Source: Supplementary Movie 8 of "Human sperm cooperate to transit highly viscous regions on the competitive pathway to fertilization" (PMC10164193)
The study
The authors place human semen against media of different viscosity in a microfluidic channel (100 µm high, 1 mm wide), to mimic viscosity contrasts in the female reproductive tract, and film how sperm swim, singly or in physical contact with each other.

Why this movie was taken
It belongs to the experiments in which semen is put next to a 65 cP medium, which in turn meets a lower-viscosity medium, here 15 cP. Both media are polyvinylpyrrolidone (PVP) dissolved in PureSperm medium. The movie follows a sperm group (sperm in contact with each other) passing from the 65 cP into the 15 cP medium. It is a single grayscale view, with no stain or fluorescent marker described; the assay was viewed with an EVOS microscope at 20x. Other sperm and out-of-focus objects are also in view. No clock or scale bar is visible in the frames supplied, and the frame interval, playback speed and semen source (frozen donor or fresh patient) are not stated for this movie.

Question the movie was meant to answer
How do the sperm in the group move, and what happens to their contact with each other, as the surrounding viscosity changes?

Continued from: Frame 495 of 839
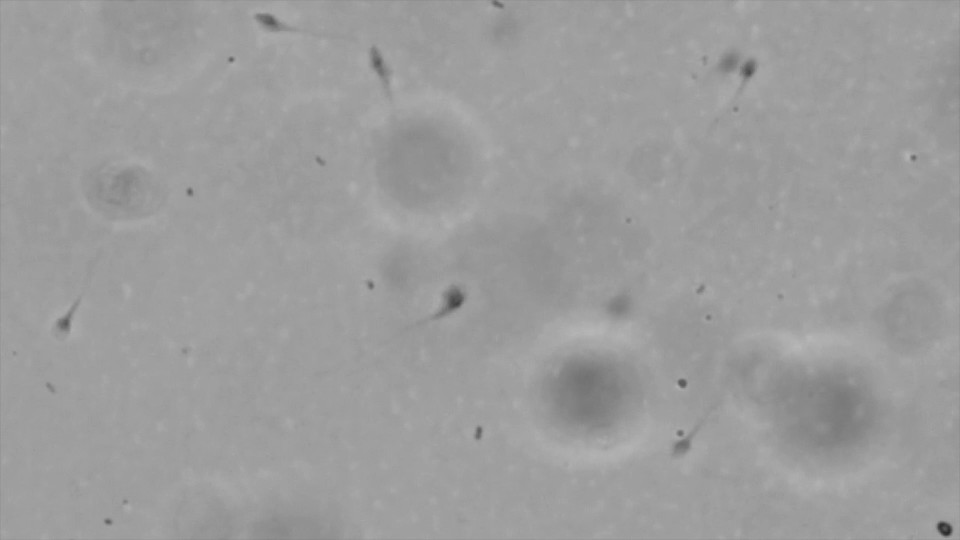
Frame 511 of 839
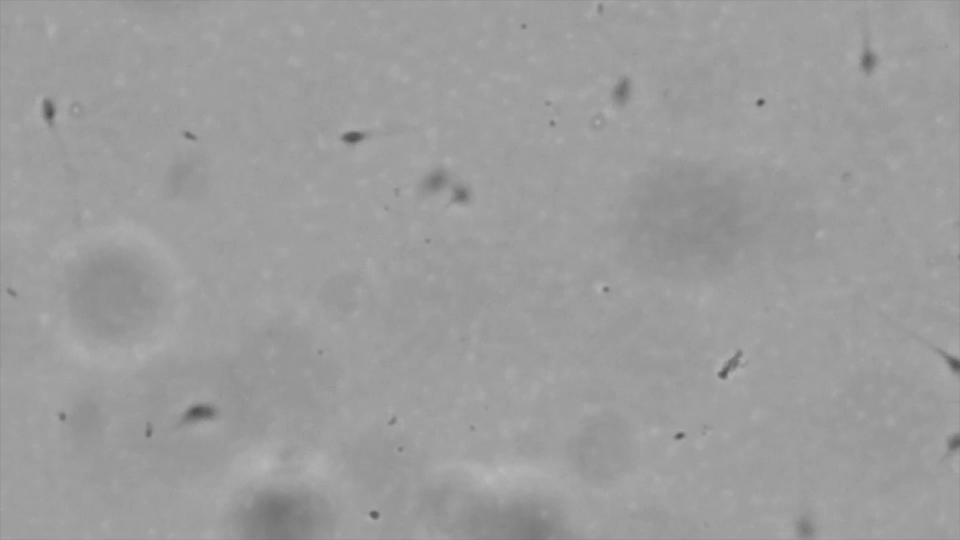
The coupled sperm are still swimming as one unit, covering roughly two to two and a half head lengths against stationary debris. That keeps the faster pace of the last three intervals, so most of their apparent displacement is field recentring. They leave the debris particle behind, showing that it was not stuck to them.

Their combined head profile turns noticeably: it points diagonally, swings across the path, then ends narrow, dark and slightly arched, with one proximal tail strand trailing. A rolling pair with stronger side-to-side swing fits this, as expected where lower drag lets the proximal flagella bend more. Entry into 15 cP medium remains only a possibility, since blended images hide part of the motion.

One single sperm outpaces them, covering over three head lengths. Two other sperm with adjacent heads at different focus advance about one head length, and a small gap opens between them; whether they are coupled is unresolved. The tracked pair shows no lasting separation.

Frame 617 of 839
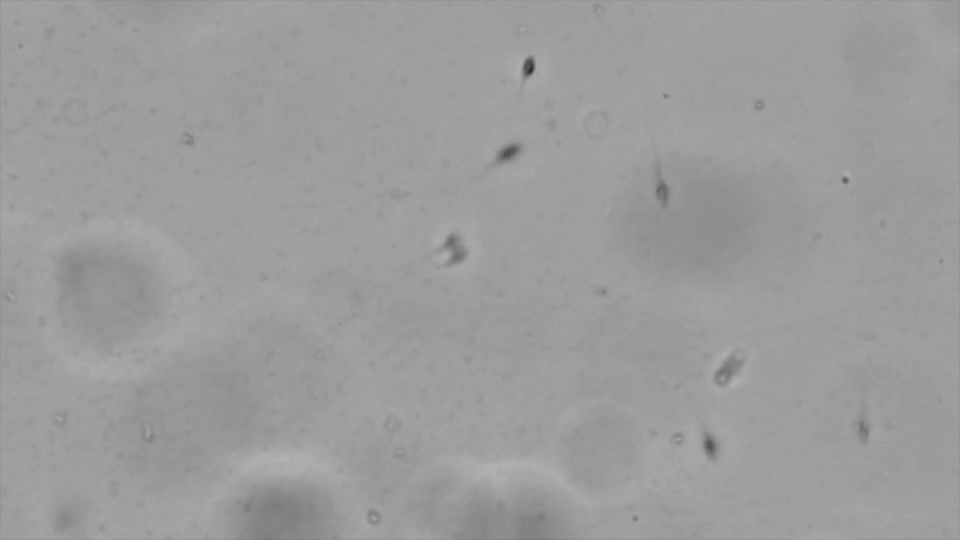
The pair is still swimming together and keeps part of its extra speed. Against debris that stays fixed throughout, it covers about twelve head lengths at a fairly even rate. That is only about a tenth below its fastest stretch and still roughly a quarter above its early pace. A partial gain lasting this long would suit a lasting drop in drag, but a stronger beat would look the same, so entry into 15 cP remains undecided.

The heads keep cycling quickly: two overlapping profiles, narrow and dark, splayed over a fork of two tails, compact again, and finally two splayed heads with separate proximal tails. Joint rolling still explains this. The focal plane also shifts late in the interval, bringing fine particles into view and paling the heads, so those particles do not mark a new medium. The forked tails could mean looser contact, but earlier forks closed again.

The two sperm with adjacent heads were not lastingly coupled: they travel at different speeds and diverge until about three head lengths apart. Single sperm on other headings outpace the pair, so contact still gives no clear speed advantage.

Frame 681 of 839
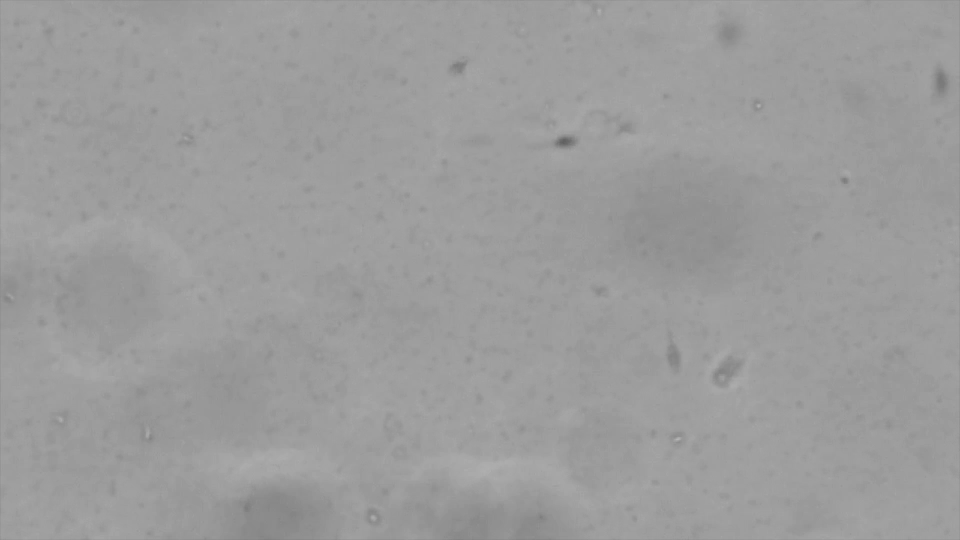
The pair stays coupled until near the end of this interval and outpaces most nearby cells, covering about eight head lengths against fixed debris at a fairly even rate. This is slightly brisker than the last interval and close to its fastest stretch, so its thrust still varies without slowing to its early pace. Entry into 15 cP remains unproven.

The fork I flagged as possible loosening closes: the splayed heads compact, reopen as two pale heads with tails converging behind, then close and open again. Repeated joint rolling with attachment behind the heads still fits best.

The pair overtakes a dark single sperm pointing much the same way, which advances only about two head lengths. Their heads pass within about one head length, but the single neither joins nor dislodges the pair, so proximity without matched speed again fails to couple cells. Another single, swimming away, covers six to seven head lengths. At the end the pair is probably the faint, out-of-focus profile ahead of the overtaken sperm, so its contact cannot be judged there.

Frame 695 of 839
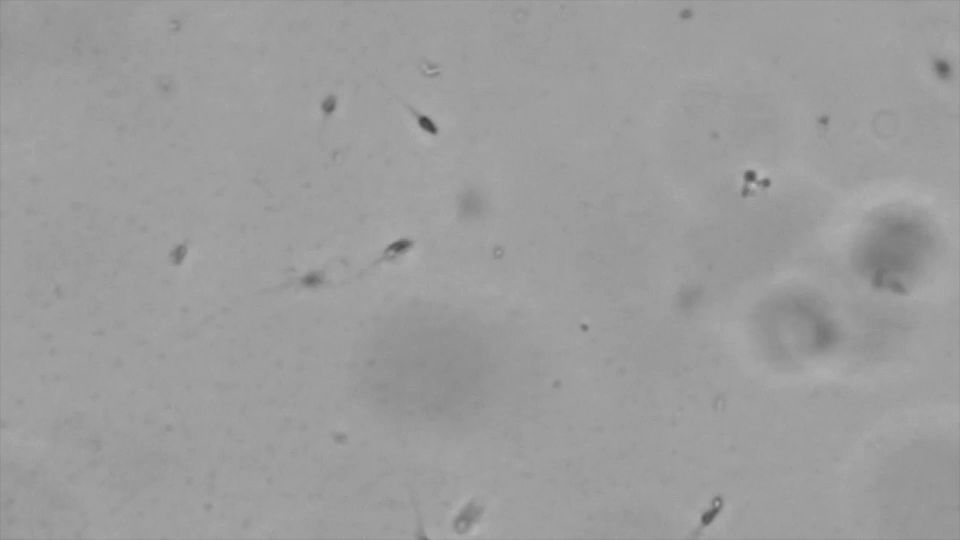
The tracked pair is still coupled. Back in focus, it is clearly the faint profile I could only tentatively identify last time, so that fading was a change of depth or focus rather than a separation. Against stationary debris it advances about one and a half head lengths, much the pace of the last interval, and nothing marks a new drop in drag.

Its heads go from a compact profile to two side by side with a thin gap, then end closely staggered, one dark and one paler, with tails converging just behind. Another turn of joint rolling, with attachment behind the heads, fits best, though sliding could contribute.

The overtaken sperm moves less than half a head length and drops further back. The pair's tails trail toward its head, but any contact is unresolved and the pair is not visibly held back. Two singles on other headings keep roughly the pair's pace, while another, farther off, barely advances, so individual thrust still varies more than contact can explain.

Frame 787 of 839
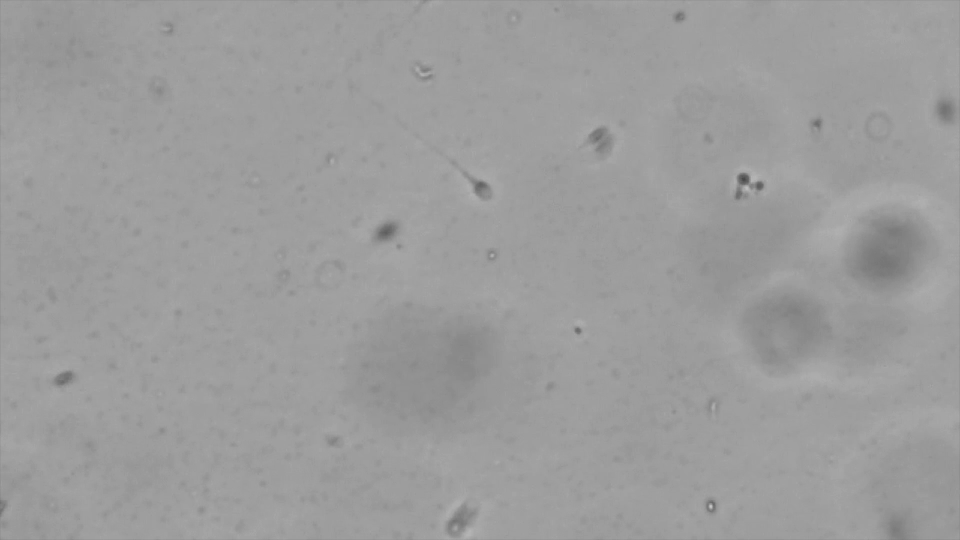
The pair is still coupled and carries on swimming, covering about nine head lengths against stationary debris. Its rate is clearly below that of the last two intervals, slowest at first and recovering later, and on average close to its early pace. The extra thrust therefore comes and goes, which is hard to pin on a single step down in drag at a 15 cP boundary.

The heads pass from compact to a pale, splayed shape, close up, fan out again, close and finally open into two parallel profiles with a thin gap, their tails meeting just behind. Joint rolling with attachment near the necks or flagella still fits best, though focus contributes to the paling.

The pair crosses close ahead of a single sperm on another heading, which neither joins nor deflects it. That sperm and the overtaken one each advance only three to four head lengths, so the pair was not tethered to the latter. A single swimming the opposite way is about half again as fast as the pair until it leaves view, so contact brings no evident speed advantage here either.

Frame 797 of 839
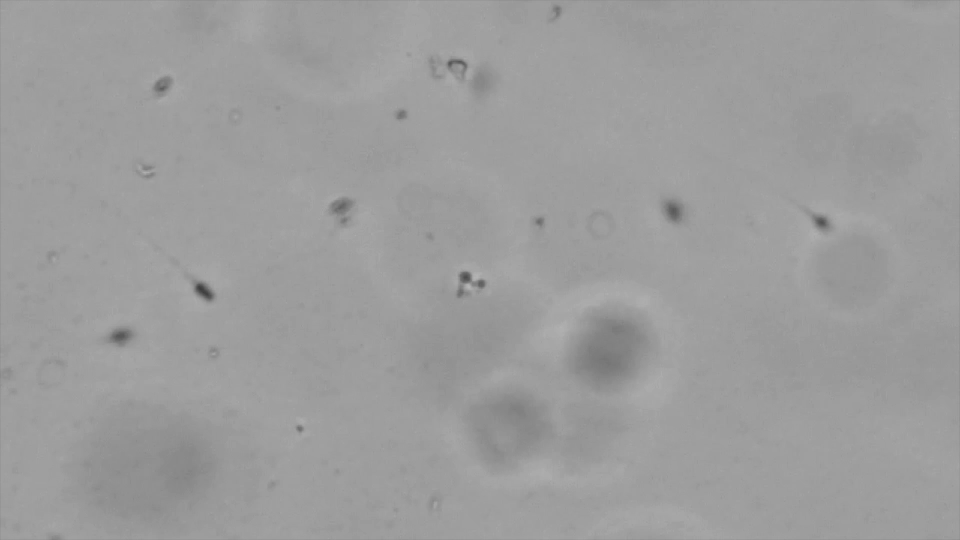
The coupled sperm are still swimming together. Against stationary debris they advance a little under one and a half head lengths, while most of their apparent displacement is field recentring. That is somewhat brisker than their recent average, but the interval is short and the changing head arrangement adds uncertainty, so it does not establish lower drag at a 15 cP boundary.

The two parallel heads close into a compact profile, then end as a closely banded shape with a small dark body just behind. This could be another phase of joint rolling with the neck region in view, a slide of one head, or passing debris. No clear separation of the two cells is visible.

The nearest tailed single sperm barely advances, yet its head changes from broad and pale to narrow and dark, probably rolling without much net thrust. Two others move half a head length or less, so the pair leads its nearest neighbours, though its own vigour may explain that.

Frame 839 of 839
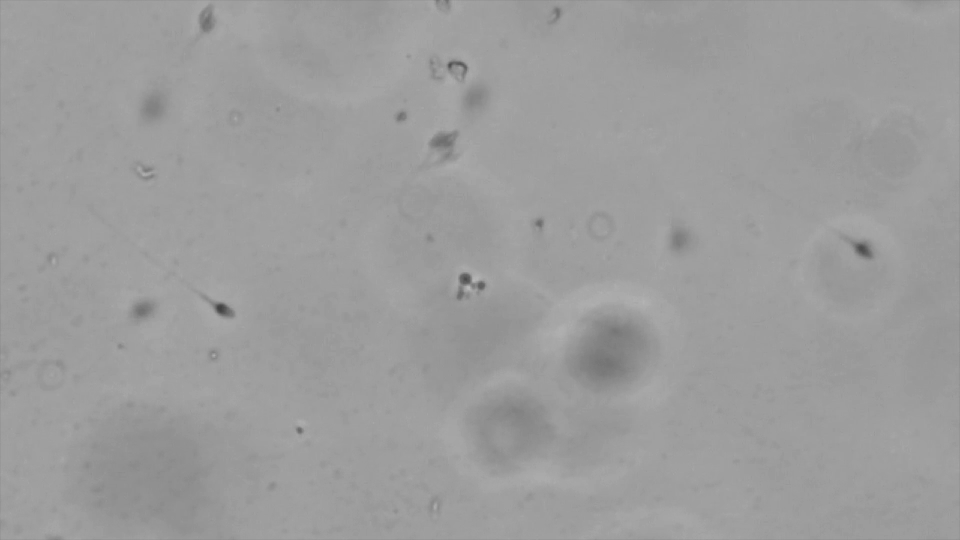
The coupled sperm are still swimming together as the movie ends, so no lasting separation has been seen. Against stationary debris they cover between four and five head lengths at a fairly even rate, a little above the previous long interval, along a nearly straight path. The heads open into two staggered profiles, narrow, broaden and compact, then separate again over tails that converge behind. Joint rolling with attachment near the necks or flagella still fits best. No obvious particle is left where the small dark body lay, so it was more probably part of the pair than debris.

A single sperm and a blurred one swimming the opposite way pass without coupling, probably at different depths. That single covers just over three head lengths and other neighbours one to two, so the pair leads locally.

Contact thus outlasts repeated changes in pace, heading and rolling rate. If the recording spans the passage from 65 to 15 cP, as it was meant to, the drop in viscosity did not part the pair. Where it crossed, and whether contact depends on flagellar synchrony, these frames cannot show.

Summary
Each human sperm propels itself by dynein-driven flagellar bending. Drag dominates at this scale, so thrust, alignment and physical contact determine whether neighbours travel together. Two sperm stay closely associated from frame 1 to 839. Their heads repeatedly go from in line to side by side, merged or splayed, while the proximal tails usually converge behind them (frames 153, 617 and 839). The pair probably rolls as a unit, attached near the necks or along the flagella. From about frame 197 this opening and closing roughly doubles in rate, from about once per 24 frames to about once per 11, and it stays quick, though less regular, afterwards.

The pair advances about 0.08 to 0.11 head lengths per frame until about frame 371 and about 0.13 from 377 to 457, some 40% faster. It then keeps part of that gain to 617, speeds up again to 681, falls near its early rate between 695 and 787, and ends slightly quicker. Its path bends most between about 361 and 511. Single sperm range from almost stationary to faster than the pair. Several pass or briefly meet it, but none visibly joins. No clock is shown, so speeds are only relative.

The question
The movie answers this partly. It clearly shows two sperm swimming as a unit, with changing head arrangement and no lasting separation up to frame 839, although the pair is briefly too defocused to judge near 681. The recording is described as following a group from 65 into 15 cP medium. If it spans that crossing, contact survived the drop in viscosity. In a companion movie where a group does disband, the heads visibly diverge into separate cells, and nothing like that happens here.

The frames do not show the boundary, so no response can be tied to viscosity. Faster rolling (from 197), faster swimming (377 to 457) and wider head swing (495 to 511) would all suit lower drag. But they do not begin together, the speed later falls back, and single sperm do not turn their heads faster. Splayed heads and forked tails (617, 839) might mean looser contact, yet earlier forks closed again. Flagellar synchrony is unresolved.

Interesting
1. The paired heads often broaden and narrow together, gaps between them close again, and the cycle quickens near frame 197. This could mean rolling about a shared axis, with adhesion behind the heads. In bull sperm, rolling slows as viscosity rises (PMC8387022), so the quickening may mark thinner fluid, or only a changed beat. I am moderately confident of rolling and unsure of its cause. High-speed three-dimensional imaging with labelled membranes and flagella, and a tracer marking the boundary, would test both.

2. One sperm moves tail-first from about 197 to at least 457, while debris stays still. Its short, thick tail ends in a knob or loop, and a faint filament extends beyond its head (381 to 419). It probably has a hairpin-bent flagellum whose free end pushes the bend forward, as in mouse mutants that progress backward (PMC9941515). The motion is clear and the fold likely. Higher-resolution imaging of the whole flagellum would confirm it.

3. Crossing, head-on and overtaking sperm come close without lasting coupling (89 to 185, 303 to 371, 617 to 681). Coupling may need matched heading and speed, or adhesive membranes. My confidence is low because depths may differ. Tracking many depth-resolved encounters, with and without seminal plasma, could separate these.

